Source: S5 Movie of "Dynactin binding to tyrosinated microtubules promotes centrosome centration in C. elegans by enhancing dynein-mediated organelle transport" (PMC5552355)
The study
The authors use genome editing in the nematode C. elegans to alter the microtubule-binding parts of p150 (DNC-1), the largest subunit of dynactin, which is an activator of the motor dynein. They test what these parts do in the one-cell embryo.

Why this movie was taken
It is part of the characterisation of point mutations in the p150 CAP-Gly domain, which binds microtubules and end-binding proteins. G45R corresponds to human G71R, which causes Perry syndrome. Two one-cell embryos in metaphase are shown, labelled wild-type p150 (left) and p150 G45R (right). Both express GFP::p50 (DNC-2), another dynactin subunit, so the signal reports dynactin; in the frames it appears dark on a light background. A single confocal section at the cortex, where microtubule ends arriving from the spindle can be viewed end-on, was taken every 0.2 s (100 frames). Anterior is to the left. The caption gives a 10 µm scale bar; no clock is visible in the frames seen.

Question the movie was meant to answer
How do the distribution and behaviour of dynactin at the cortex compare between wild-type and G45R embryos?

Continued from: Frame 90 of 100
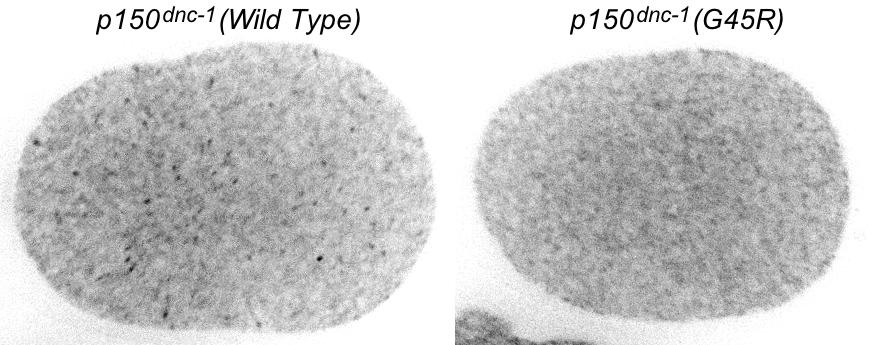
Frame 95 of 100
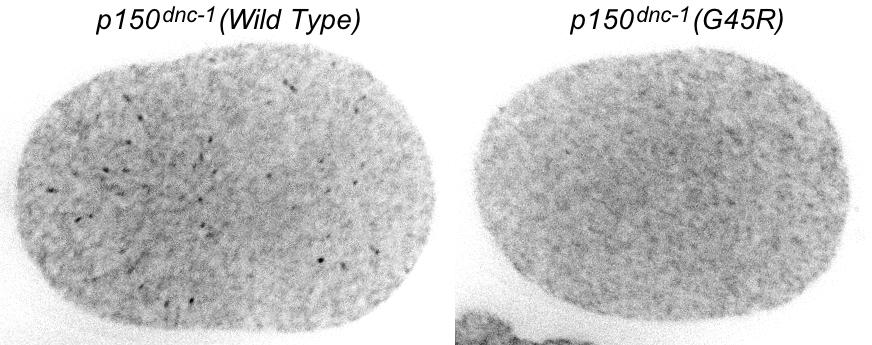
In the wild-type embryo, the anterior aster replaces much of its set of dynactin-bearing ends within one second. The strong focus just anterior of its centre disappears by 0.4 s, while another, close to the centre on its midcell side, appears by then and lasts to the end. The far-anterior focus also fades, but a new streak nearby builds from about 0.4 s and shifts outward slightly, as a growing end might. On one flank, a radial streak peaks around 0.4–0.6 s and then fades, while two opposite-flank foci persist with varying strength, as if dynactin loads and releases on stalled ends. Posterior to midcell, a weak focus becomes a close pair by 0.8 s, perhaps two ends from the posterior aster. The long-lived posterior focus still barely moves, keeping cortical anchoring plausible.

In the G45R embryo, dynactin remains diffuse. One faint speck near the posterior margin holds its place throughout, again compatible with rare residual binding; no radial array forms.

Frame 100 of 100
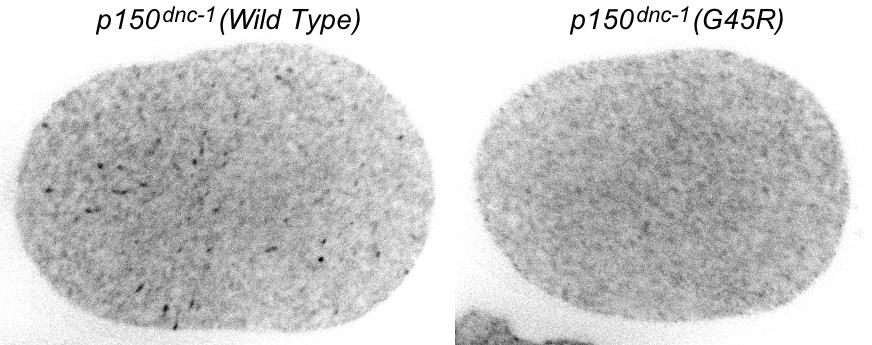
In the wild-type embryo, dynactin keeps loading, riding and leaving individual ends as the movie closes. On the outer side of the anterior aster, one of two neighbouring foci strengthens from about 0.6 s while the other fades, so adjacent ends gain and lose dynactin independently. Another anterior focus creeps outward by under a micron, and a far-anterior one creeps and then stalls. The focus beside the aster's centre is lost by 0.4–0.6 s, replaced by a new focus and streak nearby. Posteriorly, a streak and focus build by 0.8 s near the long-lived focus. That focus has now been present since the first frame, drifting only about 1.4 µm in 20 s, which fits cortical anchoring better than an ordinary end contact.

The G45R embryo still has only diffuse dynactin: the posterior-margin speck fades within about 0.4 s and another internal speck is briefly visible. Over 20 s, it never builds the renewing radial array, which strongly suggests that CAP-Gly function is needed to concentrate dynactin on microtubule ends. Proof would need labelled microtubules or EB proteins showing normal arrival at the cortex.

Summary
In the wild-type embryo, dynactin gathers on what are probably microtubule plus ends as astral microtubules reach the cortex, where dynein can pull on the spindle. Roughly 20–45 clear foci are present at any moment above a diffuse pool. About 60% of them can still be followed a second later and about a quarter after two seconds, so they turn over within a few seconds. Around the anterior aster, short dynactin streaks point away from a common centre. This fan thins by about 7.4 s, refills by 8.4 s, thins again near 12 s and is rebuilt by 14.8 s, so end arrival or visibility fluctuates. Nearly all the clear foci there move outward, most of them slowly. A few advance at about 0.7–0.8 µm/s (for example at 10.6–11.8 s), as freely growing ends would, while others gain or lose dynactin almost in place. One posterior focus outlasts all the rest.

In the G45R embryo, dynactin stays diffuse to the end (19.8 s), with 0–5 comparably strong specks per frame. It forms no radial array. Its longest contacts are rare, weak and stationary, lasting about 1–2 s.

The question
Wild-type dynactin forms a renewing population of cortical foci and radial streaks that move outward, whereas G45R dynactin is almost entirely diffuse. Frames 1, 28, 54, 75 and 100 each show this contrast, and frames 54–60 best show outward movement. The movie answers the descriptive question clearly for these two embryos, but the mechanism only partly, because microtubules and EB proteins are unlabelled. The study's companion movies help. At midplane, wild-type dynactin comets coincide with EBP-2 (S1 Movie). At midplane, G45R dynactin still collects on the spindle but shows almost no astral comets (S3 Movie), which makes a focal-plane difference or a general loss of dynactin unlikely. A second wild-type embryo has cortical foci, and the other CAP-Gly mutant, F26L, lacks them (S4 Movie). Loss of CAP-Gly-dependent end binding is therefore the likeliest cause, though fewer arriving ends is not excluded. This movie does not test whether dynein's pulling is impaired, and one embryo per genotype says nothing about variability.

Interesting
1. One wild-type posterior focus is present in every frame, drifting about 1.4 µm in 20 s. Dynactin may be held there by cortical dynein, which LIN-5 anchors in this embryo (PMC6214656). Confidence is moderate, because repeated arrivals could mimic one focus, and no focus lasted as long in the second wild-type embryo. Two-colour imaging with dynein or LIN-5, plus microtubules, would test this.

2. Of 173 clear foci around the anterior aster, 92% moved outward, but at a median of only about 0.25 µm/s, against 0.73 µm/s for microtubule growth here. Complete tracks of clear foci lasted about 2 s, against about 1 s for EB1-marked ends at the cortex (both comparison values from PMC5071606). Ends may slow against the cortex, or their tilt may hide part of the movement. Some foci also share a radial path, and the far-anterior row is lost one focus at a time, as if ends follow one another. Confidence is moderate for slow outward movement and low for bundling; fast imaging of tubulin with EBP-2 would separate these.

3. A few weak G45R foci hold one place for a second or two (for example at 9.8–11 s and 16–17.6 s). Mutant dynactin may retain slight end binding, or reach the cortex independently of CAP-Gly. Confidence is low, since the mottled background is close in strength. Counting such foci in many embryos, with EBP-2 labelled and with LIN-5 depleted, would distinguish these.

